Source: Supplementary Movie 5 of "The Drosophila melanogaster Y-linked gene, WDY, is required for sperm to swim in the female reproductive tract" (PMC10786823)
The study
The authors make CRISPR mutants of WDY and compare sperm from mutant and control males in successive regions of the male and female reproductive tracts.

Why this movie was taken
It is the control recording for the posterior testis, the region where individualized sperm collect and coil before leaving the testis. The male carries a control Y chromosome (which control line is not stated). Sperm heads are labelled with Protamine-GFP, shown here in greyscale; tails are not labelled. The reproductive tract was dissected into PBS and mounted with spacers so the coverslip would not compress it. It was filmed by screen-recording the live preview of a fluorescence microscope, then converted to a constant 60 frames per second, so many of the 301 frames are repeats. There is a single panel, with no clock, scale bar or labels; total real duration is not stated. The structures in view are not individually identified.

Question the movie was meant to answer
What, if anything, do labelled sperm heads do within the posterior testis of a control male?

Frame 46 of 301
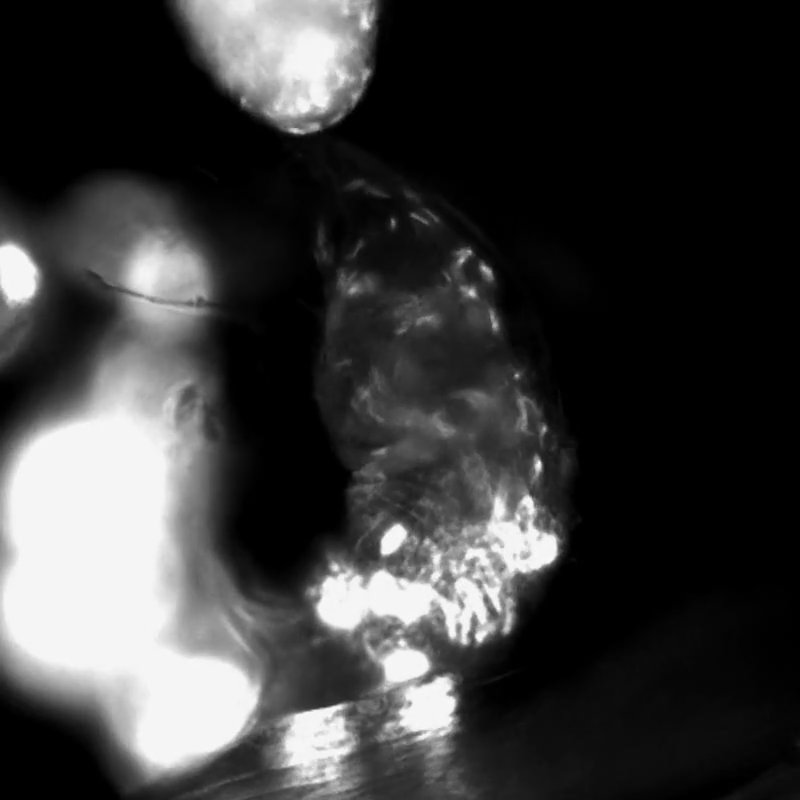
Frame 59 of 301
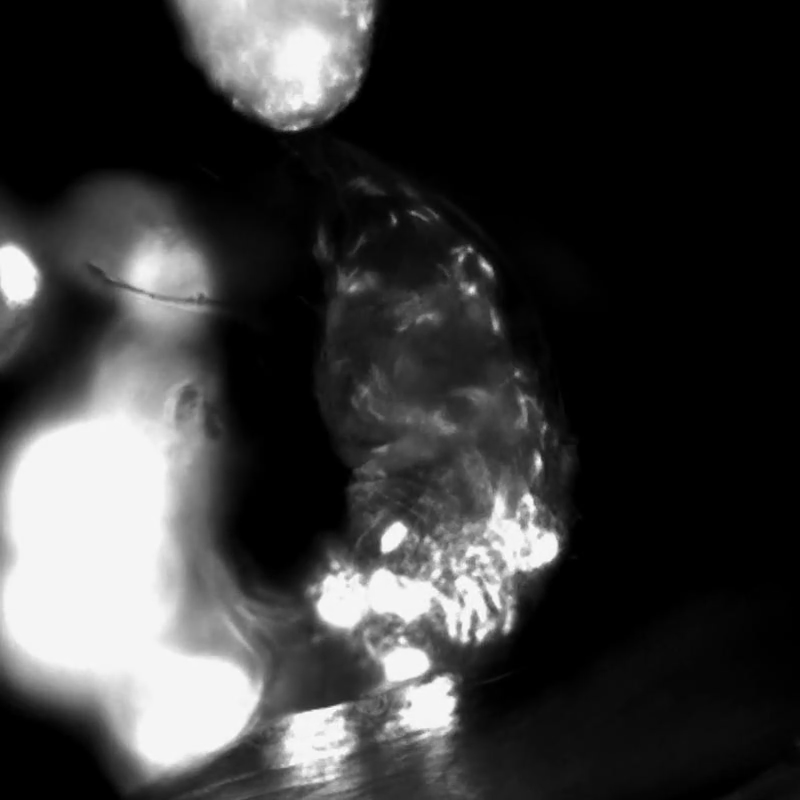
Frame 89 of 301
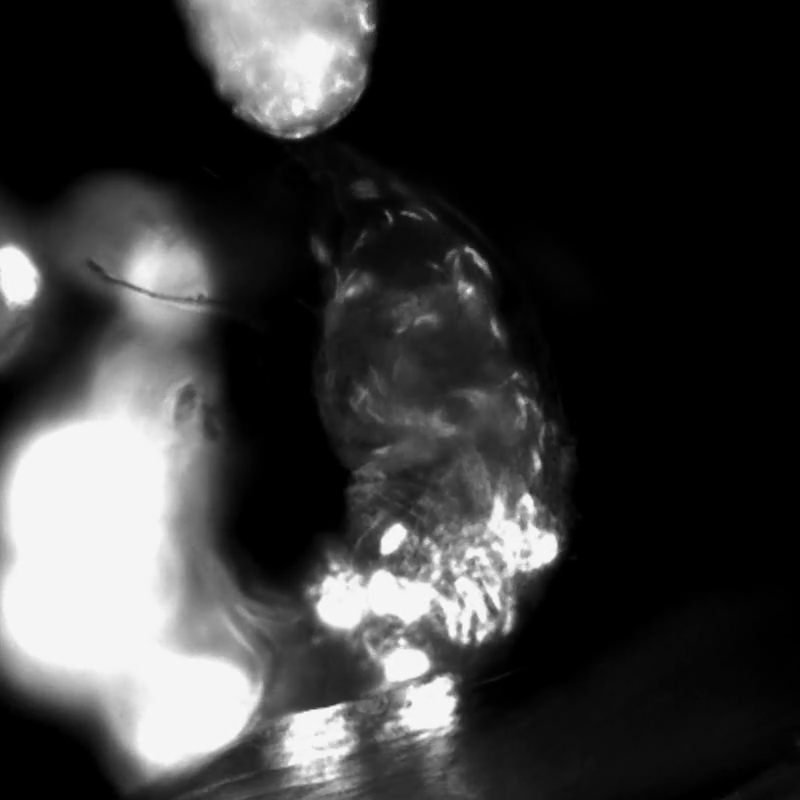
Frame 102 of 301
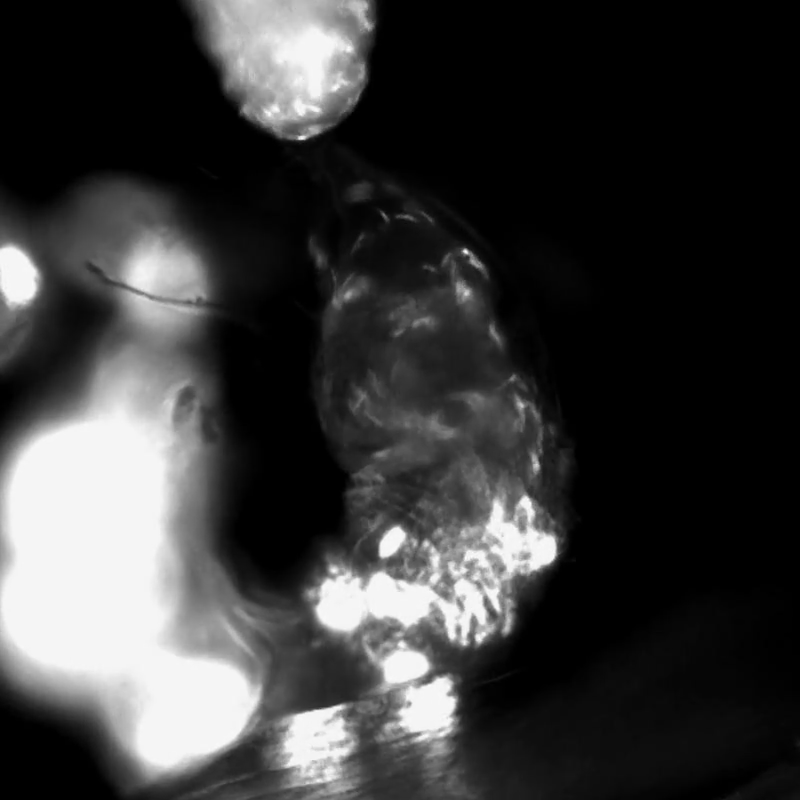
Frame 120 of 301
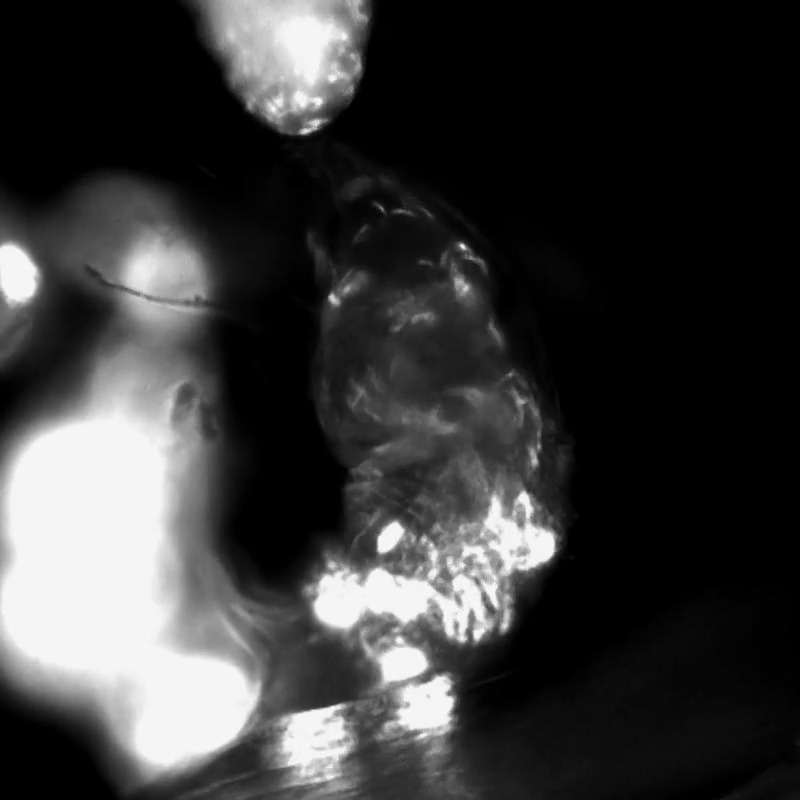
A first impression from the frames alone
Heads move only where they are scattered, while bundled heads in the same sac stay in register. Seen: near the exit, single heads turn, slide and meet. Meanwhile the finger-like clusters keep almost the same order from first to last frame. Established: head cyst cells hold bundled heads until release, and tails are unlabelled here. Inference: the split may mark the point where sperm become mechanically free, so head motion may report release from the cyst as much as axoneme activity. If so, comparing heads between control and mutant testes could mix up motility and release.

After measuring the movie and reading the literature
Loose sperm heads move; bundled heads stay put
In one control fly testis, 13 of 14 tracked bright spots (sperm heads) at the tapered end slid or turned during the movie, while 0 of 28 spots in bright clusters that look like still-packaged sperm bundles did, which fits earlier work showing that support cells hold bundled heads together until release.

Before fly sperm leave the testis their heads are held in bundles gripped by a somatic head cyst cell. Does this control movie show loose heads moving beside still bundles, and does that affect how motility is read?

What could not be tested comes first. Cyst cells and tails are unlabelled, there is one control testis, and in the only other testis movie (WDY, Movie 6) the crowded part is saturated and unfocused. The cause of the split is therefore inferred, and its repeatability unknown.

The split itself is real. After removing regional drift, 13 of 14 tracked spots at the tapered end moved more than 6 pixels, against 0 of 28 in the two bright clusters. A second detection gave 8 of 8 tip spots and 1 of 47 cluster spots. Pattern correlation from first to last frame, using unsaturated pixels, was 0.32 at the tip and 0.93 in the finger-like clusters. Two controls support this: clusters dimmed to tip contrast with added noise gave no false movers (0 of 28), and artificial 10-pixel moves in the clusters were all recovered (28 of 28). Motion inside solid white blobs remains unseen.

The first reader's wording needs narrowing. Along the two sides of the sac only 10 of 28 spots moved, so movement is neither confined to the tip nor shared by all scattered heads. In the WDY testis and control seminal vesicle about 10% and 11% of 70 spots moved, and the paper notes vesicle tails beat while heads are still. Being unbundled may permit movement; it does not guarantee it.

The likeliest explanation is ordinary biology: the clusters resemble the compact Protamine-GFP bundles of Fig. 1c. Desai and colleagues showed live that mature heads stay tightly bundled against the wall during coiling, and move about one another when the cytoskeleton is disrupted. Loss of cyst-cell junctions leaves scattered heads at the testis base. Crowding or adhesion could also hold the clusters.

The source paper reports individualized heads slowly swimming here, citing this movie, and scores 20 control and 23 WDY testes, without a bundled-versus-released category. The remaining supplementary figure legends do not concern this region. What is left as new is a same-field count in one untreated animal. The warning that head motion could mix release with motility is reasonable but untested; the paper's tracked testis fields show separate heads in both genotypes, and its tail-beat assay uses dissected sperm. A modest reminder to score bundled and loose heads separately.

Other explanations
1. Saturation, dimness or tracker slip produces the contrast. Mostly excluded: 0/28 false movers after dimming, 28/28 injected 10 px moves recovered. Solid saturated interiors remain untested. 4% as full explanation.
2. Whole-organ drift or contraction. Real but subtracted; the tip still moves 15 px within its own group. 3%.
3. Bundled tails are still and motility begins at release. Not testable, tails unlabelled; about 30% as a contributor, compatible with the main reading.
4. Crowding or adhesion to the terminal epithelium, rather than cyst enclosure, holds the clusters. Dense vesicle heads are also held while tails beat. About 18%.
5. Passive stirring of loose heads by fluid or unseen beating tails. Tip heads move in differing directions, against simple flow. About 20% as a contributor.
Rivals 3 and 5 overlap with the main reading, so the figures do not sum to 100.

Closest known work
PMC2683793 (opened by passages), the nearest: live acrosome imaging; same, mature bundles stay tight and attached to the wall, and heads move about one another once bundling is disrupted; differs, disruption by drugs, slower imaging, and no naturally released heads beside bundles in the passages read.
PMC6398457 (opened): loss of Dlg1 in cyst cells releases sperm early and leaves scattered free heads at the testis base; differs, perturbation, no fast head tracking in the passages read.
PMC8689351 (opened): release imaged every 5-10 min; heads retract from the head cyst cell, tail first.
PMC10786823 (source, opened): moving individualized heads, not the still bundles.
PMC12059139 (opened): dTSSK2 sperm motility; no bundle/free comparison in the passages read.
Left as new: only a fast, same-field, untreated count of moving loose heads beside still clusters in one animal.

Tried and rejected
Raw correlation as proof of stillness: rejected, because clipping the right edge raised it to 0.93-0.98; replaced by unsaturated high-pass correlation, spot tracks, and dimming and injection controls. Drift as the whole cause: rejected after regional registration. 'Only near the exit': rejected, 5/14 right-edge and 5/14 left-mid spots also move. 'All scattered heads move': rejected, 18/28 side spots do not exceed 6 px. The split in Movie 6: not testable. Brightness confound (rho -0.61): reduced but not removed by the dimming control. A heavier tracking run gave no output and was rerun lighter.

